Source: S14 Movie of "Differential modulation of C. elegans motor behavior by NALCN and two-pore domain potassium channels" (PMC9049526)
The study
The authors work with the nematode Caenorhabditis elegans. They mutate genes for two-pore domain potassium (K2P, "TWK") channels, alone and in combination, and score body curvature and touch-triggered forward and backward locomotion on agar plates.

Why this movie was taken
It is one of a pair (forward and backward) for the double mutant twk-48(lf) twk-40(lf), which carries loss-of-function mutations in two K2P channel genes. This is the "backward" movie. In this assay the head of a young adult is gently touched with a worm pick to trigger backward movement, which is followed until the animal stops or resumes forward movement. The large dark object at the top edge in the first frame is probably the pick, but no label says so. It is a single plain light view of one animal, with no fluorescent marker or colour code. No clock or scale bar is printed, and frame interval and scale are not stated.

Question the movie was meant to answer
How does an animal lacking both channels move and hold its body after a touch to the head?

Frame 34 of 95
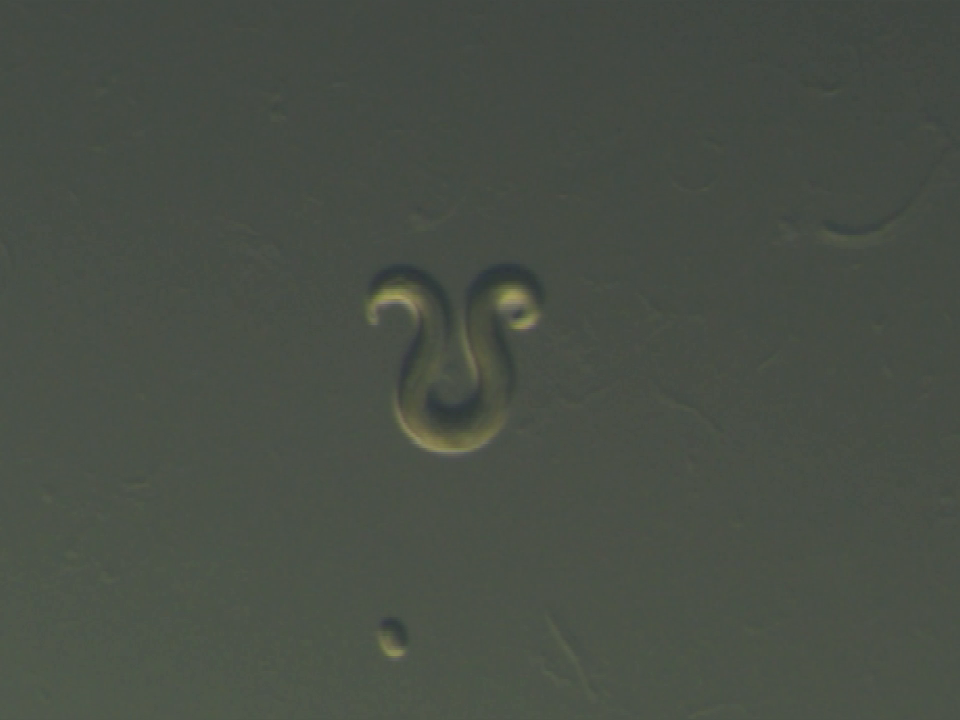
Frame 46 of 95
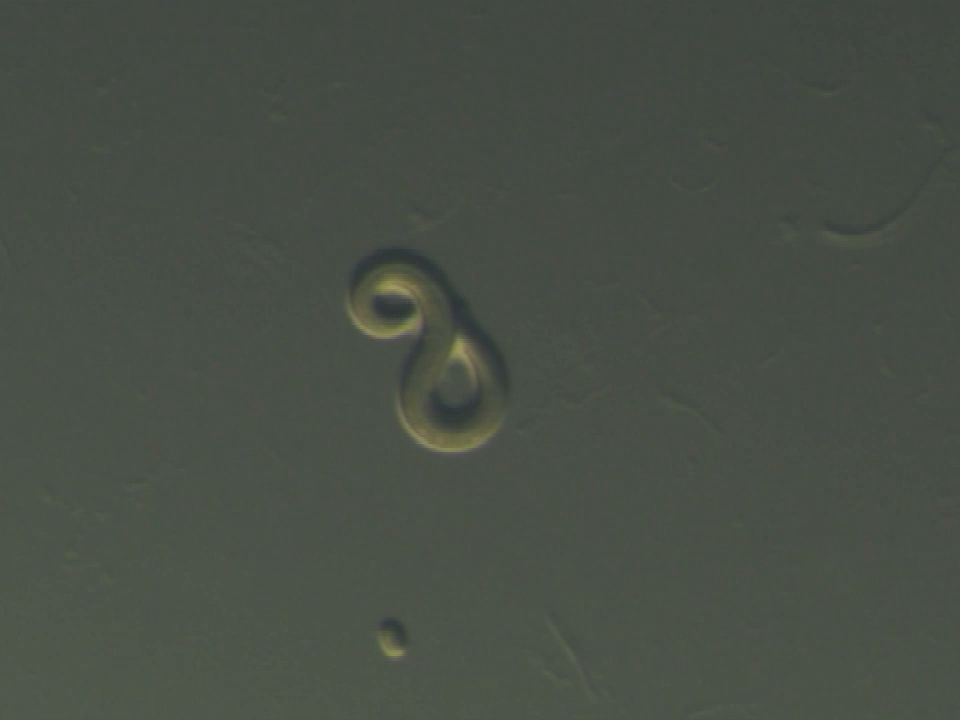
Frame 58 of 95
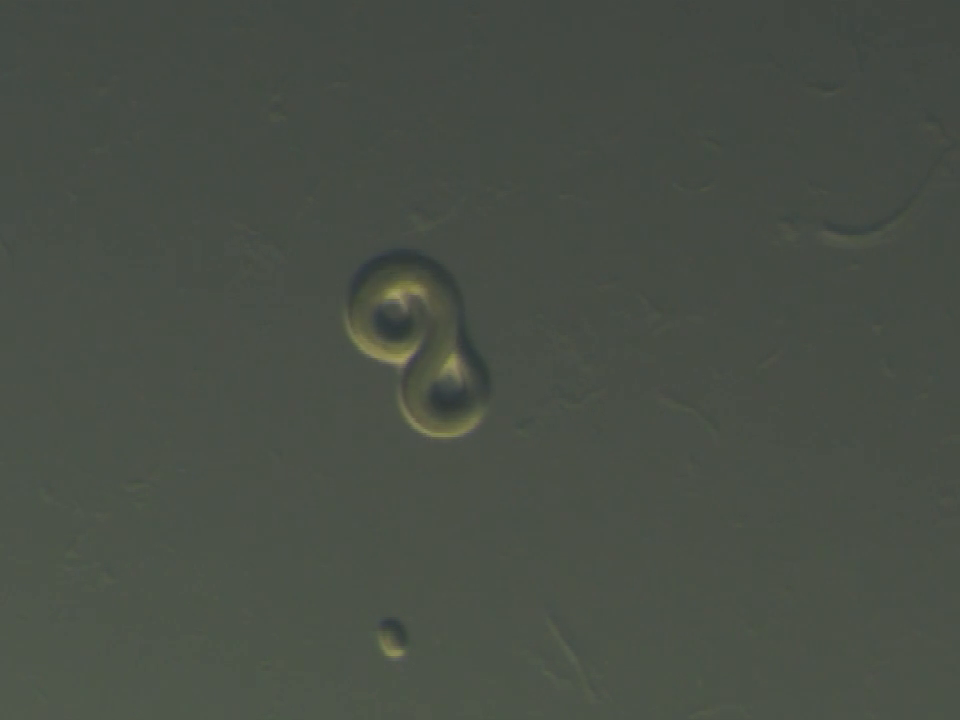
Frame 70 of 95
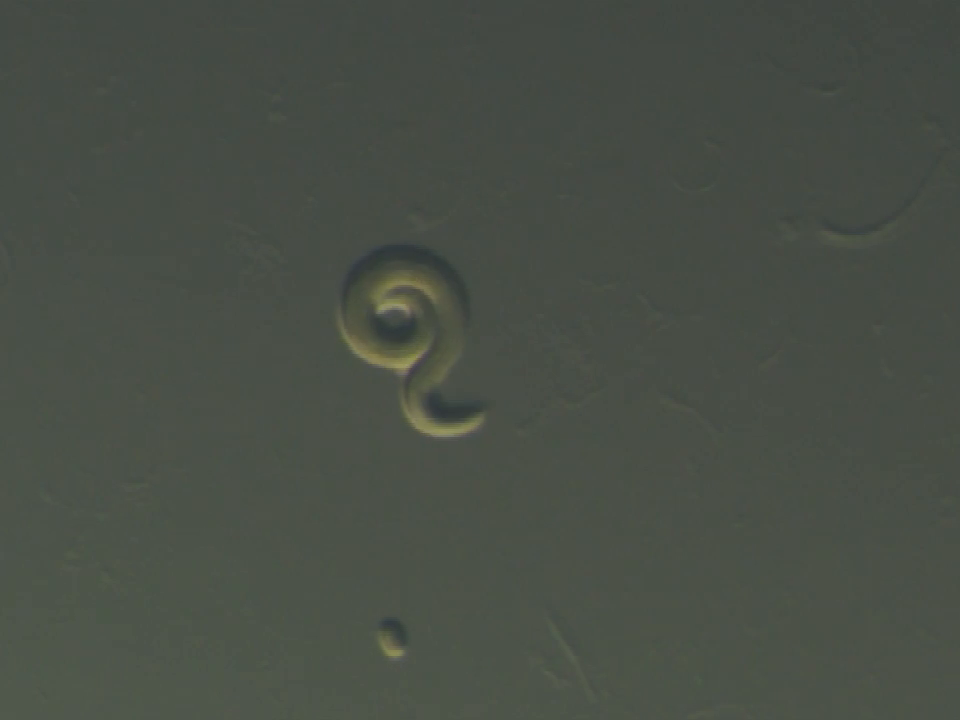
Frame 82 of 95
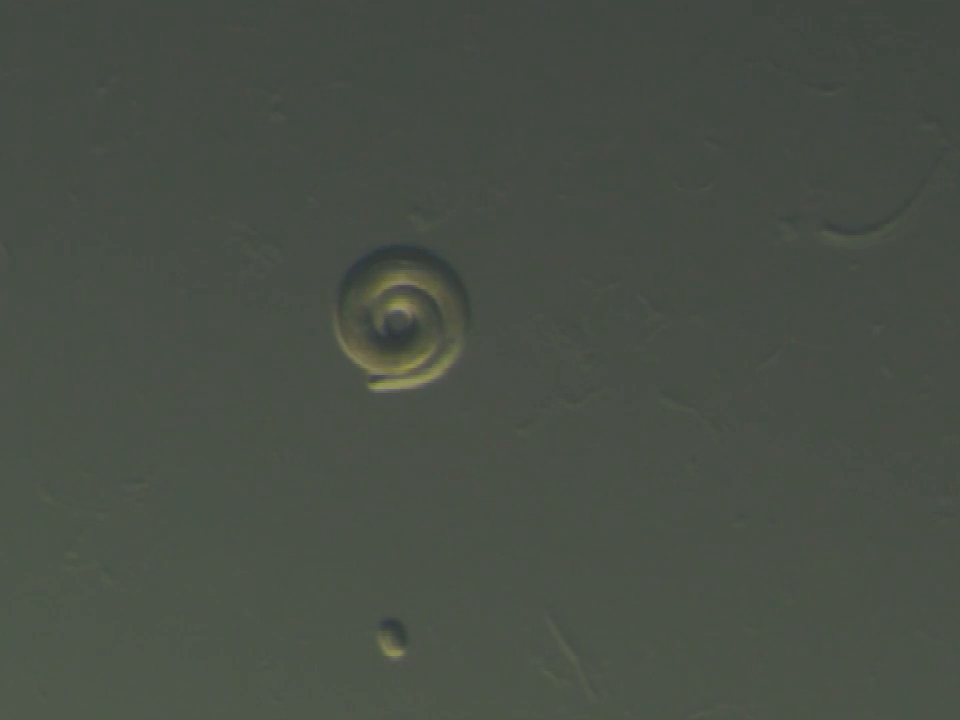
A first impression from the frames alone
The tail makes one opposite bend, then stops alternating and spirals inward under continued backward drive. Seen: the tail hook formed by frame 34 is never followed by a bend to the other side. The trunk keeps feeding in and the tail winds inside its own loop until about frame 81. Established: A-class motor neurons can generate backward rhythm, and leak potassium channels restrain excitability. Inference: posterior A-class neurons or muscles may stay locked on one side, a plateau-like state. The surrounding trunk may instead trap the tail mechanically, because the missing switch and the self-contact occur at nearly the same time.

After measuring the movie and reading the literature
Over-bent worm tail coils inward while backing
In one worm lacking two potassium leak channels, and in one worm of a related double mutant, the tail bent so sharply during backing that it met the trunk about when a normal tail would switch sides, and it then wound inward; what stopped the switching was not tested.

What cannot be decided comes first: plain-light movies show neither muscle nor neuron activity, and no reversal with self-contact prevented is available. Whether the rhythm stopped is therefore untested.

What is seen is clear. A backing worm normally throws its tail left and right in turn. In this one twk-48 twk-40 animal, the tail swings once to the opposite side (frames 17-24), hooks, meets the trunk at frames 42-46, slips inside its own loop and winds inward until about frame 80. The first reader's description holds.

Wild type (one animal, five flips) switches every 20-24 frames, when the last bend spans about 0.38-0.45 of the body and has turned at most 187 degrees. The mutant's bend spans 0.40 at frame 40 but has turned 305 degrees by hand trace, about 1.7 times as tight. It closes on the trunk roughly when a switch would be due. The twk-40; unc-58 animal matches: 302 degrees over 0.38, then tail-first winding. That makes two of two backward Coiler movies, and none of the two other backward movies. The twk-40 single makes a looser bend, misses its trunk and flips. I favour self-capture of an over-deep bend, but only at about 55%.

Several results speak against it. Contact alone does not force winding: the wild-type head closes a loop on the trunk and then crosses it, the twk-40 tail reaches the trunk at frames 282-302 without winding and earlier passes close by and bends away, and this mutant's tip lay near the trunk at frames 1-17 before turning away. The captured tip stays tightly curled in both coilers. In the second coiler the bend lasts about 23-27 frames before contact, at or just beyond the wild-type interval; in this animal it reaches 0.48 of the body by frame 44, slightly past the wild-type range. A one-sided plateau in tail neurons or muscle thus keeps about 25%, and feedback that holds the phase about 13%. Against a motor-neuron plateau, expression from a cholinergic motor-neuron promoter did not rescue twk-40 curvature.

The yardstick is borrowed: this animal's first bend is already present in frame 1, playback speed is assumed equal, and traces are by one hand.

The source paper names both doubles coilers on head touch, cites this movie, and notes very deep curvature. The tail-first order and the timing of contact are all that is added, in one animal with one like case. Figures 1-5 and the supplementary figures were read by caption only. This is a close reading of a published phenotype, not a new phenomenon.

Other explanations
(1) One-sided plateau or a lengthened half-cycle in tail motor neurons or muscle (about 25%). Seen for: no flip for 35-40 frames after contact; curled tip in 2 of 2 coilers; points (a)-(d). From papers: Fig 6A marks expression of these genes in motor neurons; loss of SLO-2 enlarges long-lasting backward bursts. Against: the tail switches normally once just before; acr-2 promoter (cholinergic motor neurons) did not rescue twk-40(lf) curvature. Untested: neural or muscle activity.
(2) Contact or bend feedback holding the phase (about 13%). Compatible with the movie, cannot be separated from (1) or capture.
(3) Reversal simply ending (about 6%). Motion drops after frame 78, but the tip travels for about 30 frames after contact.
(4) Decode or segmentation artefact (<1%): visible by eye in successive frames.

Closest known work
Nearest: PMC9049526 (source, opened in passages): same genotype and movie, already named coiling on touch with very deep curvature. Left as new: only the tail-first order and the rough match between contact and the expected switch, in 1 animal with a like case in 1 other.
PMC5780044 (opened in passages): A motor neurons are oscillators for backward movement; ablating premotor interneurons raises curvature; no tail self-winding in the passages read.
PMC8966088 (opened in passages): losing SLO-2 and other K+ channels enlarges tonic or long-lasting backward bursts; different channels, no posture like this in the passages read.
PMC7986531 (opened in passages): cross-inhibition needed for fast alternation; GABA mutants shrink on head touch.
PMC5030097 (abstract only): wild-type omega and delta turns from a head-curvature pulse; head-led, here tail-led.
PMC4595081 (abstract only): posture detection in severe coilers.

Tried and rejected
Automatic segmentation of S14, S16 and S4 failed, so these were traced by hand, 6, 4 and 2 frames; only S3 was skeletonised. The S4 traces are weakest: the head leaves the crop at frame 38 and the two traced lengths differ by 11% (384 and 428 px), so its per-length curvature is approximate. After frame 46 in S14 overlap prevents a midline; tip position is by eye. Asked whether a flip was overdue before contact: not shown in S14, borderline in S16. Seconds: not possible, no clock. Which end leads in S13 is inferred from shape and direction of travel.

